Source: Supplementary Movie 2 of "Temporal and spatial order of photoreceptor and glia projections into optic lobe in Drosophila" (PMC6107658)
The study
The authors follow photoreceptor axons and retinal glia from the Drosophila larval eye disc, through the optic stalk, into the optic lobe of the brain, and test whether wrapping glia matter for the map the axons form. Wrapping glia ensheathe photoreceptor axons; surface glia are another glial type in the disc.

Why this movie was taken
To watch glia in live eye-brain tissue cultured ex vivo. A 15 min heat shock (hs-FLP) switched on labelling in random cells, and discs were dissected 24 h later. Green is mCD8-GFP, a membrane marker driven by the glial driver repo-GAL4, so only labelled glial clones are visible. The sample contains both wrapping and surface glia clones, told apart by shape; the left-most clone is wrapping glia. Single panel, anterior of the eye disc to the top. The printed clock runs from 0:00:00 to 9:05:27 over 66 frames, about 8.4 min apart if evenly spaced. Scale bar 30 µm.

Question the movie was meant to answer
How do the shape, position and number of labelled wrapping and surface glia change, if at all, over several hours?

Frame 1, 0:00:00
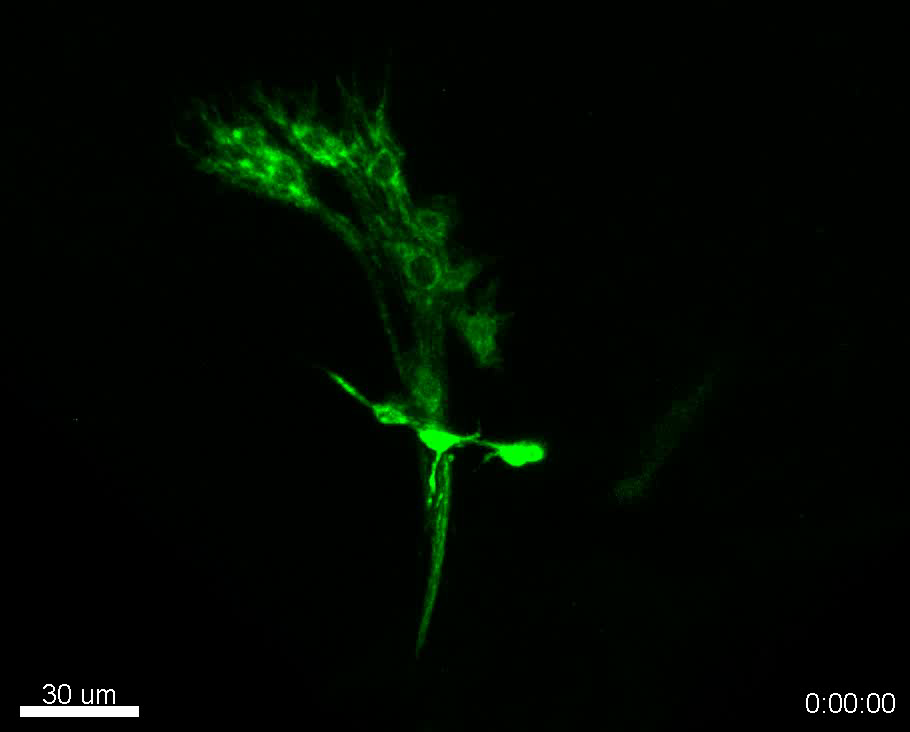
The developing fly eye sends its photoreceptor axons posteriorly across the basal side of the disc and through the optic stalk to the brain. From other work, glia migrate the opposite way, from the stalk into the disc. Surface glia migrate and divide, while those that contact axons can differentiate into wrapping glia, stop dividing (PMC7595039) and extend membrane with the axons through the stalk toward the brain (PMC8722191). Here mCD8-GFP outlines only random glial clones, leaving axons and unlabelled glia unseen, so the test is whether glia still extend, move or divide over nine hours.

At the start the wrapping glia already look differentiated. The left-most clone splays a brush of fine processes anteriorly, probably along axon fascicles, and sends one thin process posteriorly. Past the presumed stalk entrance, a dim strand that appears to continue it ends nearly 30 µm short of the brighter neighbouring bundle, so the clone has not yet reached as far toward the brain. Membrane rings around dark, nucleus-sized centres mark several cell bodies along the tract.

Flatter, ragged-edged cells beside the tract may be surface glia. Three compact, brighter cells straddle the convergence point, with slender processes running across the tract and one along it. They carry more reporter or more tightly packed membrane; their spindle shapes could suit migrating glia, though one frame cannot show movement.

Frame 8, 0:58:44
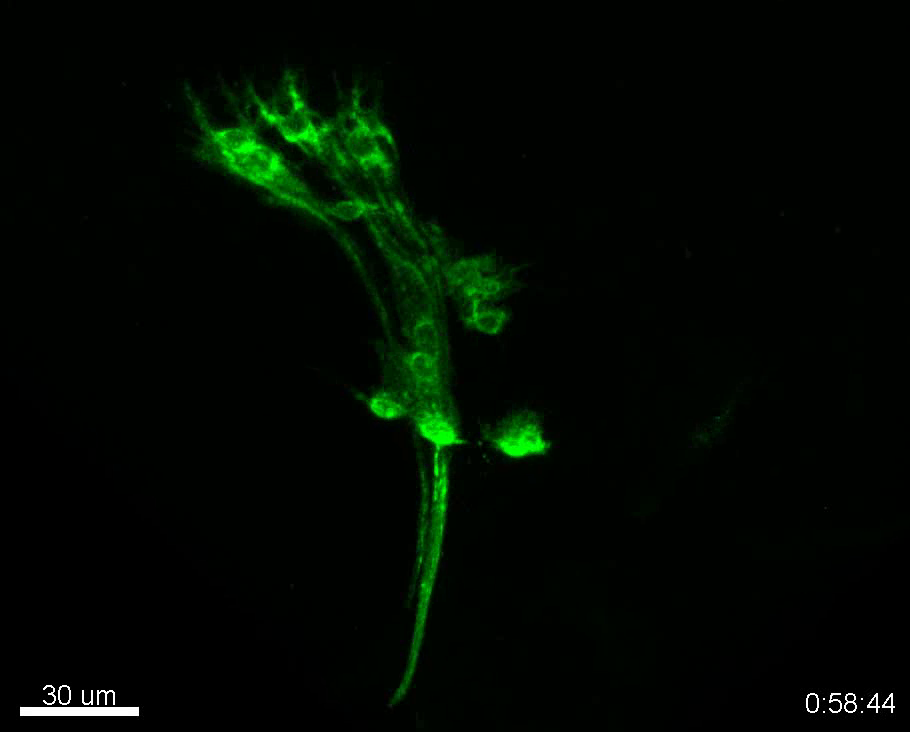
The left-most wrapping glia lengthen toward the brain, as glia that follow axons through the stalk would. The tip of their thin posterior strand advances about 17 µm, while the clone's cell bodies stay put and its brush reshapes. The brighter bundle beside it also lengthens about 12 µm, but nearly stops by 0:42 while the thin strand keeps going. That difference favours growth over tissue shifting into view.

Glia also divide. Beside the tract, one presumed surface glial cell draws in its ragged edges and rounds up by about 0:08, becomes compact and bright, and by 0:33 has given way to two adjacent ringed cells. That sequence fits mitosis and cytokinesis, although chromosomes are unlabelled.

Inside the tract, a glial cell body slides roughly 15 µm posteriorly, elongating on the way. The surrounding strands persist, so probably the nucleus is travelling within an extended cell. Another cell body leaves the middle bundle: a fine process bridges the gap to the left-most clone's bundle by 0:25, and the cell body moves into that gap from about 0:42.

The bright cells at the convergence point barely advance, but retract lateral processes and lose a link by 0:50. The one off the tract begins to open a ragged margin.

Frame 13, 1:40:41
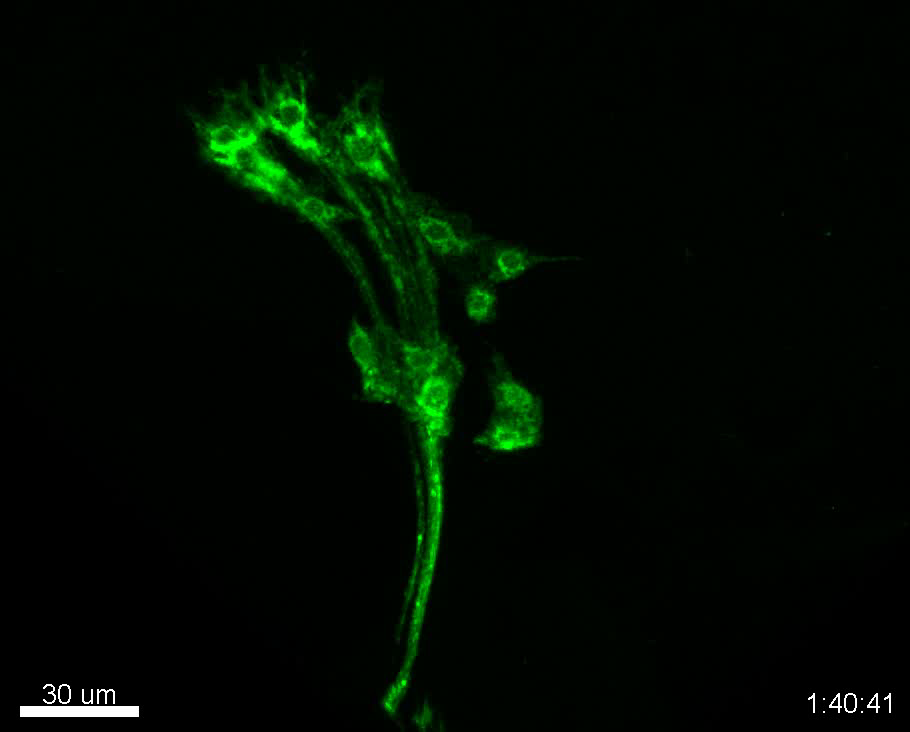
The compact glia at the stalk entrance are now spreading and moving into the disc, the direction expected of glia migrating in from the stalk, while wrapping membrane extends the opposite way. By about 1:07 all three have ragged, flat margins. One moves its cell body roughly 15 µm anteriorly along the tract's edge, and the one on the tract advances less. The third, off the tract, resolves into two ringed bodies by 1:24, through division or the separation of overlapping cells. They dim as they flatten; the off-tract glia keep about the same total signal over a larger area, so their earlier brightness probably came from compacted membrane.

The left-most wrapping clone's posterior strand advances another 9 µm toward the brain, although its brush only remodels. The neighbouring bundle no longer lengthens clearly; its end thickens into a club. The cell body that left the middle bundle reaches the left-most clone's bundle by 1:07 and stays there, still joined back by a fine process.

Beside the tract, the presumed surface glia disperse into three cells. One settles at the tract's edge, while the other two stay joined by a thin strand until about 1:32 and are apart by 1:40, possibly a late abscission. One of these extends a fine process away from the tract.

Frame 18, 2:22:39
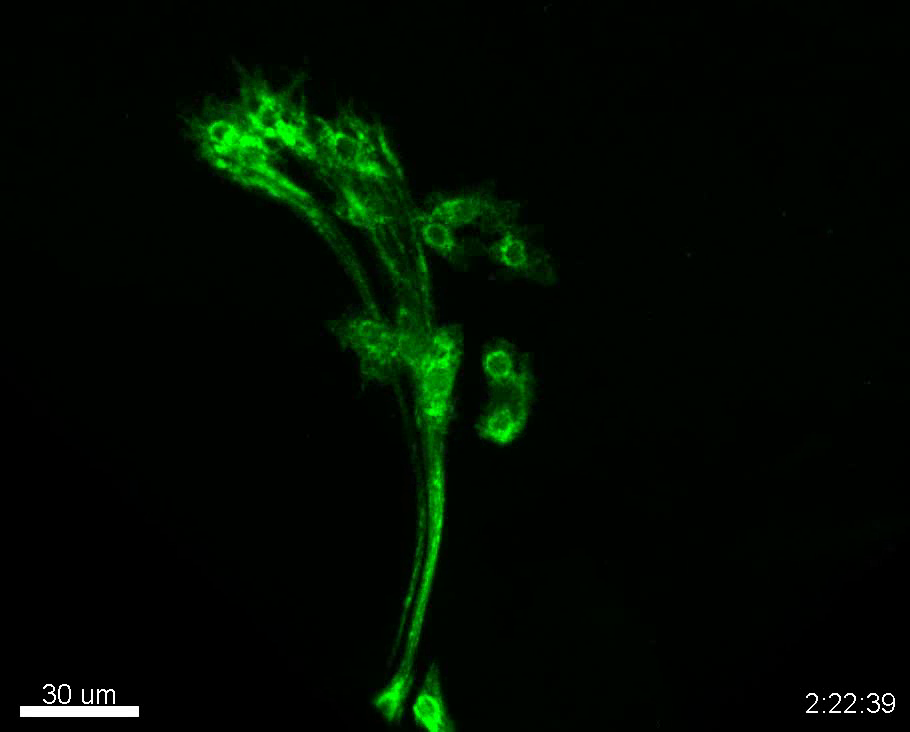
Glia keep migrating, and several do so in two steps: a process reaches out first, then the cell body follows. The cell body that crossed from the middle bundle to the left-most clone's bundle now goes back: it points a short process across the gap at 1:40, and from 2:05 recrosses about 10 µm, while both bundles persist. This round trip suggests a glial cell, or the nucleus of one spanning both bundles, that is not committed to either.

The left-most wrapping clone's posterior strand advances 5–6 µm more toward the brain. That makes about 32 µm since the start, slowing from roughly 17 to 8 µm per hour. Its brush remains in place.

Near the stalk, the off-tract pair holds an anterior process until about 2:05. One nucleus then advances roughly 9 µm into it within one frame interval, staying linked to its partner by a membrane sheet.

Among the presumed surface glia, the fine process proves transient and broad sheets replace it. One sister moves nearly 20 µm to the tract's edge as its neighbour spreads away. A spindle-shaped cell also enters from the brain side, tip toward the disc, consistent with inward migration. I see no clear division.

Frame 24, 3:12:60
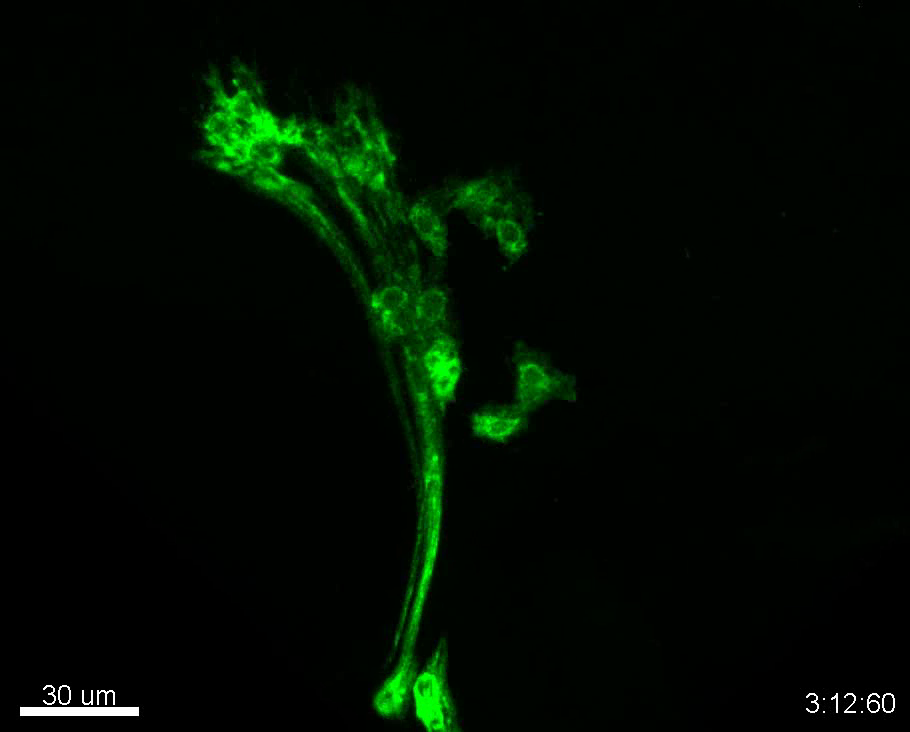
A glial cell divides at the stalk entrance, so these cells can still proliferate after starting to migrate. The cell on the tract's edge, probably one of those that had spread there, draws in its ragged margin by 2:47, is a bright, compact body at 2:56 and is split by a cleft at 3:04. By 3:12 the halves are dimmer and reopening, as expected after mitosis and cytokinesis. The brightening with rounding supports compacted membrane as its cause.

Its neighbours keep moving into the disc: the cell on the tract's other side pulls in its flat margin and advances about 10 µm anteriorly onto the strands, and another nucleus advances beside it. The off-tract pair draws together, then parts again with only a narrow neck between them, so the earlier advance was not sustained.

One presumed surface glial cell elongates along the tract's edge. In the middle bundle a wrapping glial nucleus slides posteriorly. The left-most clone's cell bodies cluster in the brush, while its posterior strand, now beside the neighbouring bundle's broad end, gains only a few micrometres.

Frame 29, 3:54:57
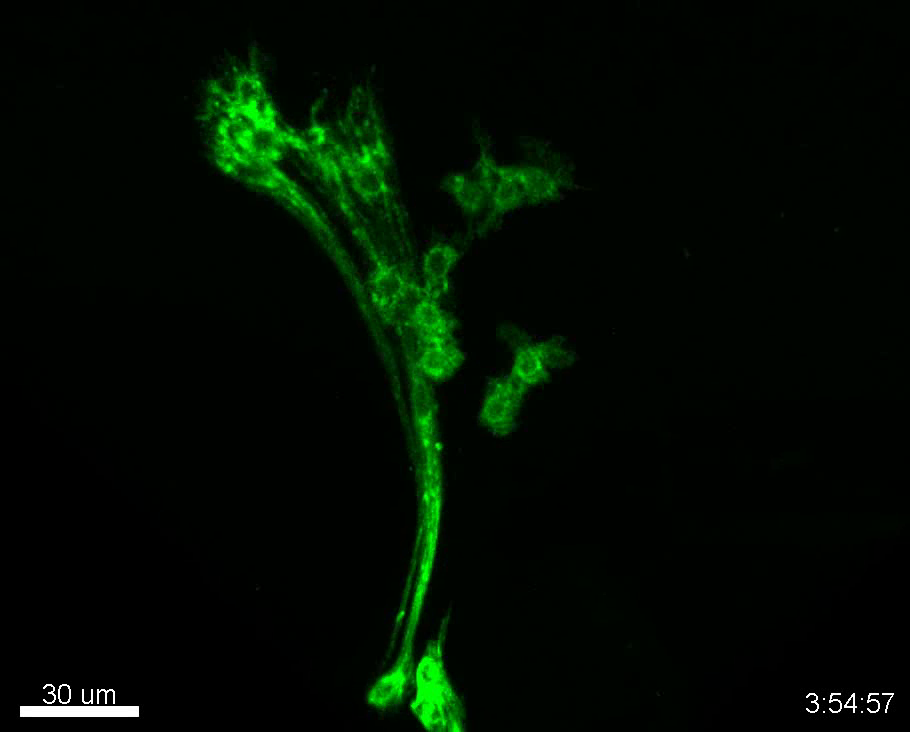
The division at the stalk entrance succeeds, and its products start to spread like the glia around them. Two ringed nuclei lie one behind the other along the tract by 3:21. The posterior daughter opens a ragged margin first, from about 3:29, and both are dimmer and flatter by 3:54.

Just ahead of them, a neighbouring glial cell again moves process first: it extends a ragged anterior process by 3:29, then its nucleus follows, about 11 µm in all, over 4 µm of it in the single step after 3:46. Its direction fits continued migration into the disc.

Contact with the tract is reversible for the presumed surface glia. The cell elongated along the tract's edge shortens, rounds without dividing, then leaves and rejoins its two neighbours roughly 14 µm away, perhaps drawn by contacts between them. The off-tract pair stays joined as its posterior cell lengthens.

Near the brain, the spindle-shaped cell proves to be the front of a bright group: at least two ringed nuclei are visible by 3:38. The group sends a slender tip toward the disc as its front body advances slightly. The left-most wrapping clone's brush remains anchored and only remodels.

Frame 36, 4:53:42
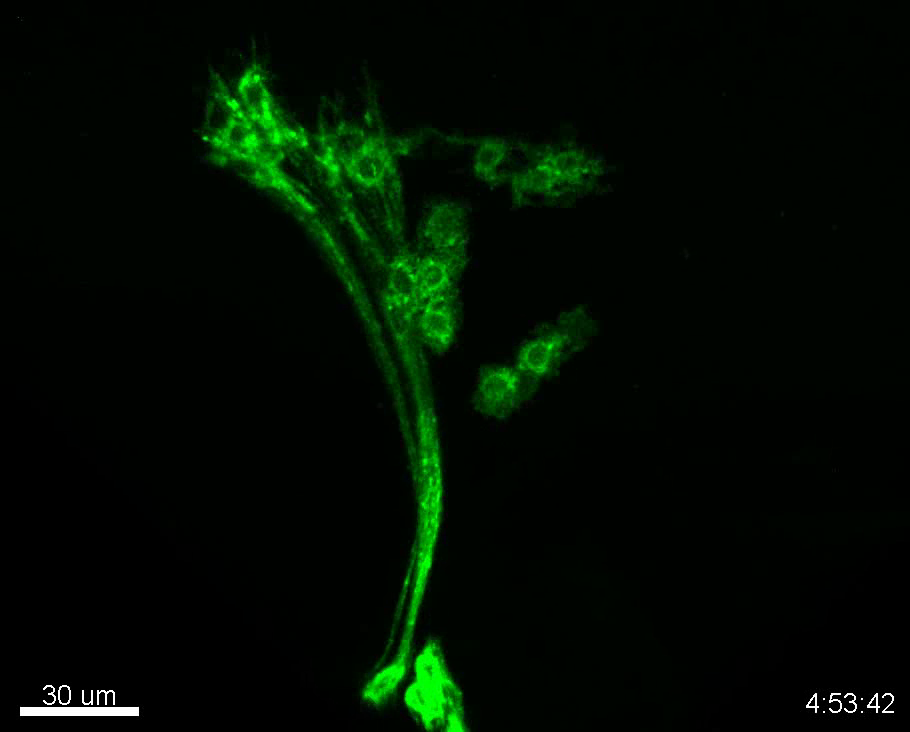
The daughters of the stalk-entrance division now migrate, so division only briefly interrupted movement into the disc. Their nuclei advance about 8–10 µm anteriorly along the tract's edge, keeping similar spacing. The neighbour ahead moves nearly as far and flattens into a dim, broad sheet, while the cell on the strands shifts much less. The group probably moves along the same substrate, but remains less tightly attached to axons than wrapping glia.

The presumed surface glia again change contacts. They lose their fine link toward the tract-edge glia after 4:11, and membrane encloses an unlabelled gap, perhaps around an unlabelled cell, that later narrows. A faint sheet spreads from the middle bundle from about 4:20; by 4:53 a thin bridge spans roughly 18 µm to these cells, suggesting contact or close overlap.

The off-tract pair concentrates its flat margins into a sheet pointing anteriorly away from the tract. Near the brain, the glial group withdraws its slender tip by about 9 µm, so that extension was probably exploratory, although its front body edges toward the disc. The left-most wrapping clone's posterior strand now bends alongside the neighbouring bundle's broad end, so the two reach about the same level. I see no clear division.

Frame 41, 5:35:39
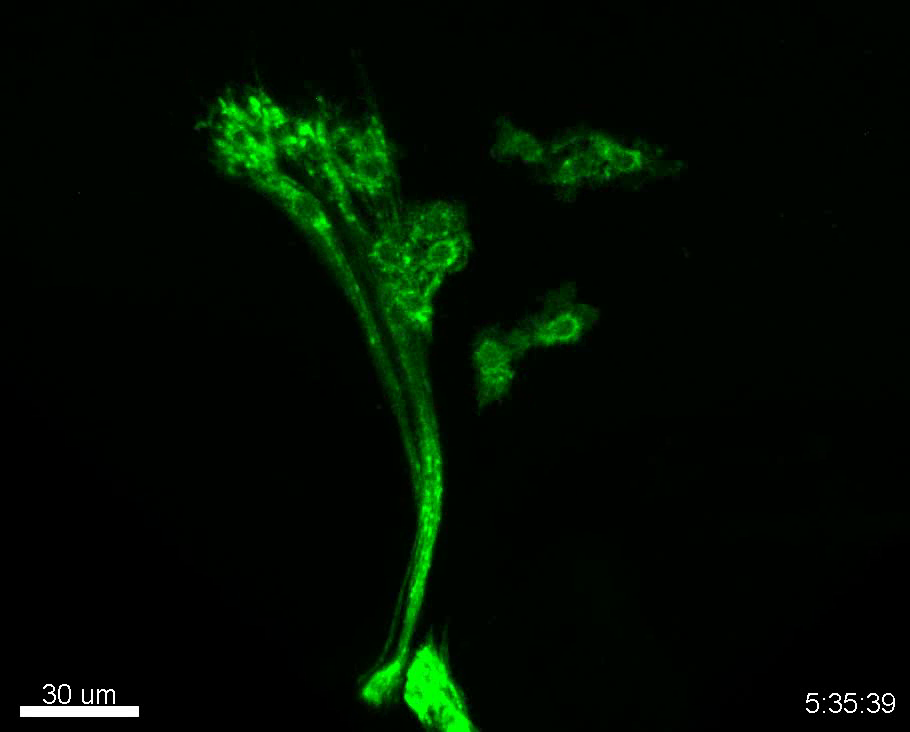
A wrapping glial nucleus now travels along its bundle, so the left-most clone is not static inside even though its brush holds its place. One ringed cell body at the base of the brush starts down the bundle after 5:18, covers about 8 µm by 5:27 and a few more by 5:35. The bundle bulges around it while the strands persist, which suits a nucleus being moved inside an extended cell, probably by motors and cytoskeleton. Earlier imaging of cultured discs also saw wrapping glial nuclei migrate up and down along axons (PMC5042436).

The bridge to the presumed surface glia turns out to come from a glial cell with its own body: by 5:02 a ringed body bulges from the middle bundle's edge, drawn toward them. The bridge is gone by 5:10, and the body draws back into the bundle by 5:35 as the presumed surface glia shift away, the farthest extending a process outward. That contact was therefore brief.

At the tract's edge, the rear glia advance 6–8 µm anteriorly while the leading cell barely moves, so the group crowds together. The off-tract pair stretches instead: its leading nucleus moves about 10 µm, the trailing one less, and a narrow neck still links them. I see no clear division.

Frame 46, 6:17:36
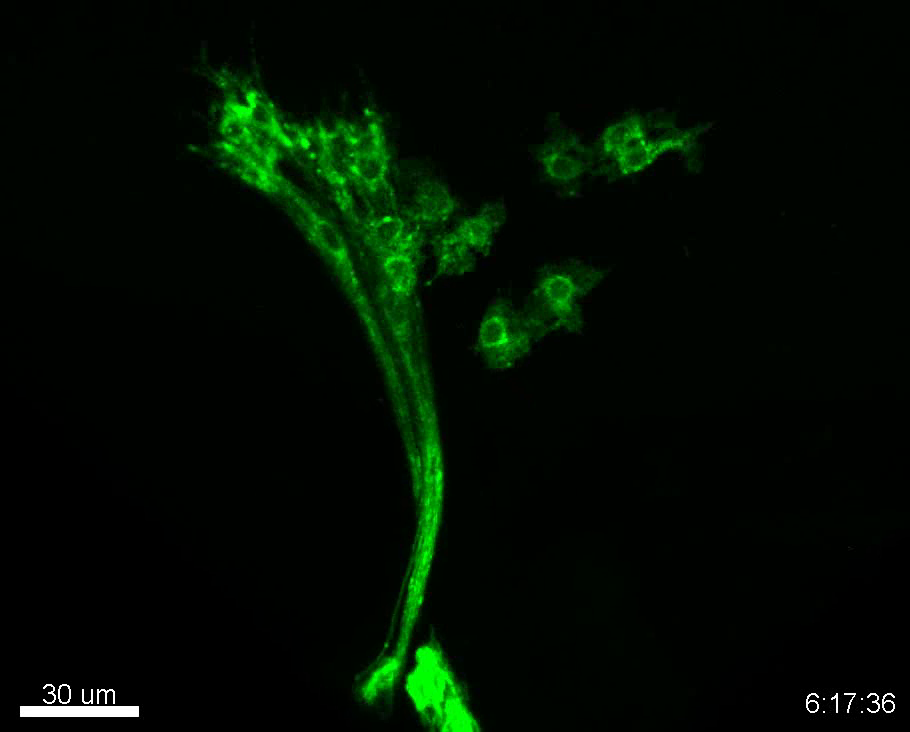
The glia at the tract's edge now part ways, so their crowding was temporary and their contacts can be undone. From 5:52 one cell pulls out of the cluster and moves about 9 µm away from the tract, trailing a thin rear thread. The rearmost cell withdraws its pointed edge and moves about 8 µm anteriorly onto the strands, while the dim leading cell also advances. Tract contact thus seems to hold some cells but not others; whether this marks a wrapping versus surface choice is a guess.

The off-tract pair again leads with membrane: the front cell extends a sheet, then a tapering tip, as its nucleus advances nearly 10 µm. Its partner draws in its rear and follows, still attached.

Among the presumed surface glia, the nearest cell moves about 9 µm away from the tract and retracts its trailing process. The left-most clone's nucleus slides another 9 µm posteriorly, mostly before 5:52, then slows. I see no clear division.

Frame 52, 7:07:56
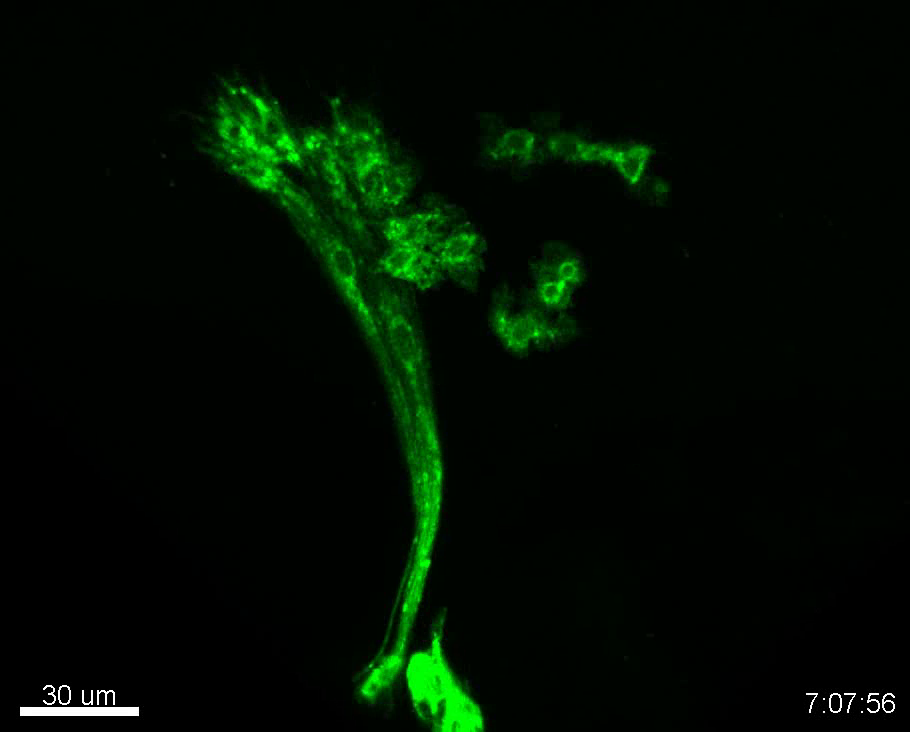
The leading cell of the off-tract pair divides, so glial proliferation continues seven hours into culture. It draws in its anterior sheet and is compact and bright by 6:42, elongates by 6:51, and shows two small rings with a bright spot between them by 6:59, probably membrane gathered at the cleavage site. By 7:07 the products lie side by side as flat membrane reopens around them; the trailing partner spreads without dividing.

At the tract's edge, the cell that pulled away rejoins the cluster by 6:34, so the parting I described was itself temporary. The dim leading cell shifts about 12 µm toward the strands.

In the middle bundle, an elongated wrapping glial nucleus emerges beyond the cluster and slides posteriorly, while the left-most clone's nucleus advances another 7 µm. Nuclear travel therefore occurs in both bundles as their strands persist.

The presumed surface glia retract their outward process and string into a chain, the nearest turning back toward the tract. The glial group near the brain extends a slender tip toward the disc again.

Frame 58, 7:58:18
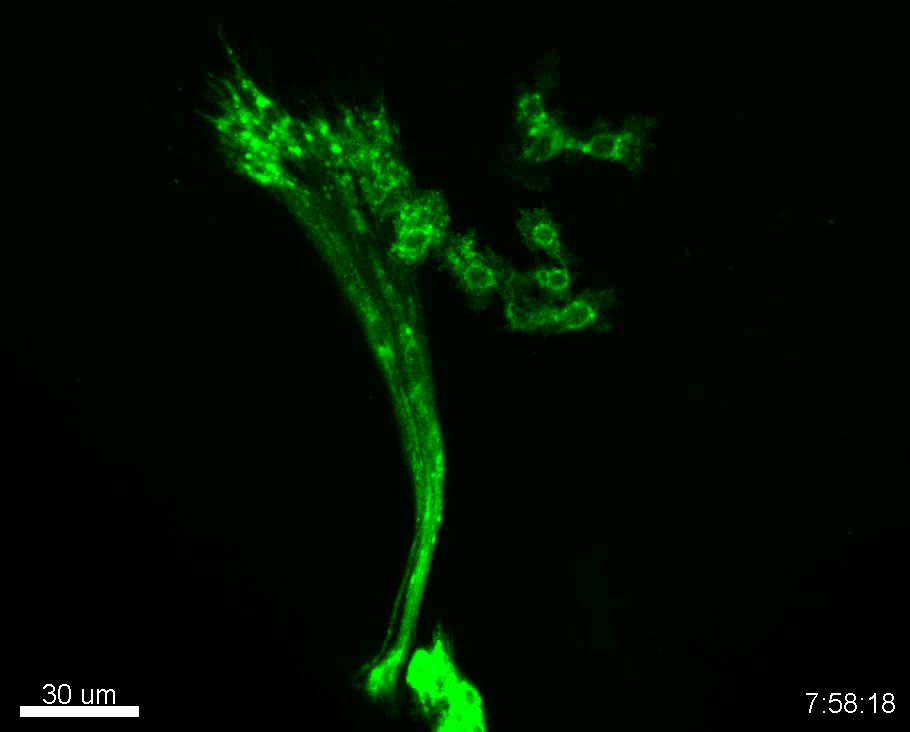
The division in the off-tract group succeeds, and its daughters are separating. Their small ringed nuclei remain close until about 7:33, then move from roughly 7 to 11 µm apart, mainly as the anterior daughter advances. The thin strand left between them could be a late cytokinetic bridge or a stretched contact. The former trailing partner instead sends its nucleus about 15 µm away from the tract while keeping membrane behind.

At the tract's edge, one glial cell extends a flat process toward this group by 7:24, and its nucleus follows, leaving the cluster by about 7:41. By 7:58 their margins touch or overlap, so glia exchange neighbours repeatedly.

The left-most clone's travelling nucleus covers another 17–19 µm posteriorly, mostly from 7:33 to 7:49, while the middle bundle's moves about 5 µm. At the opposite end, the clone's brush sends one fine process roughly 12 µm further anteriorly, probably along an axon. The presumed surface glia turn anteriorly rather than continuing toward the tract.

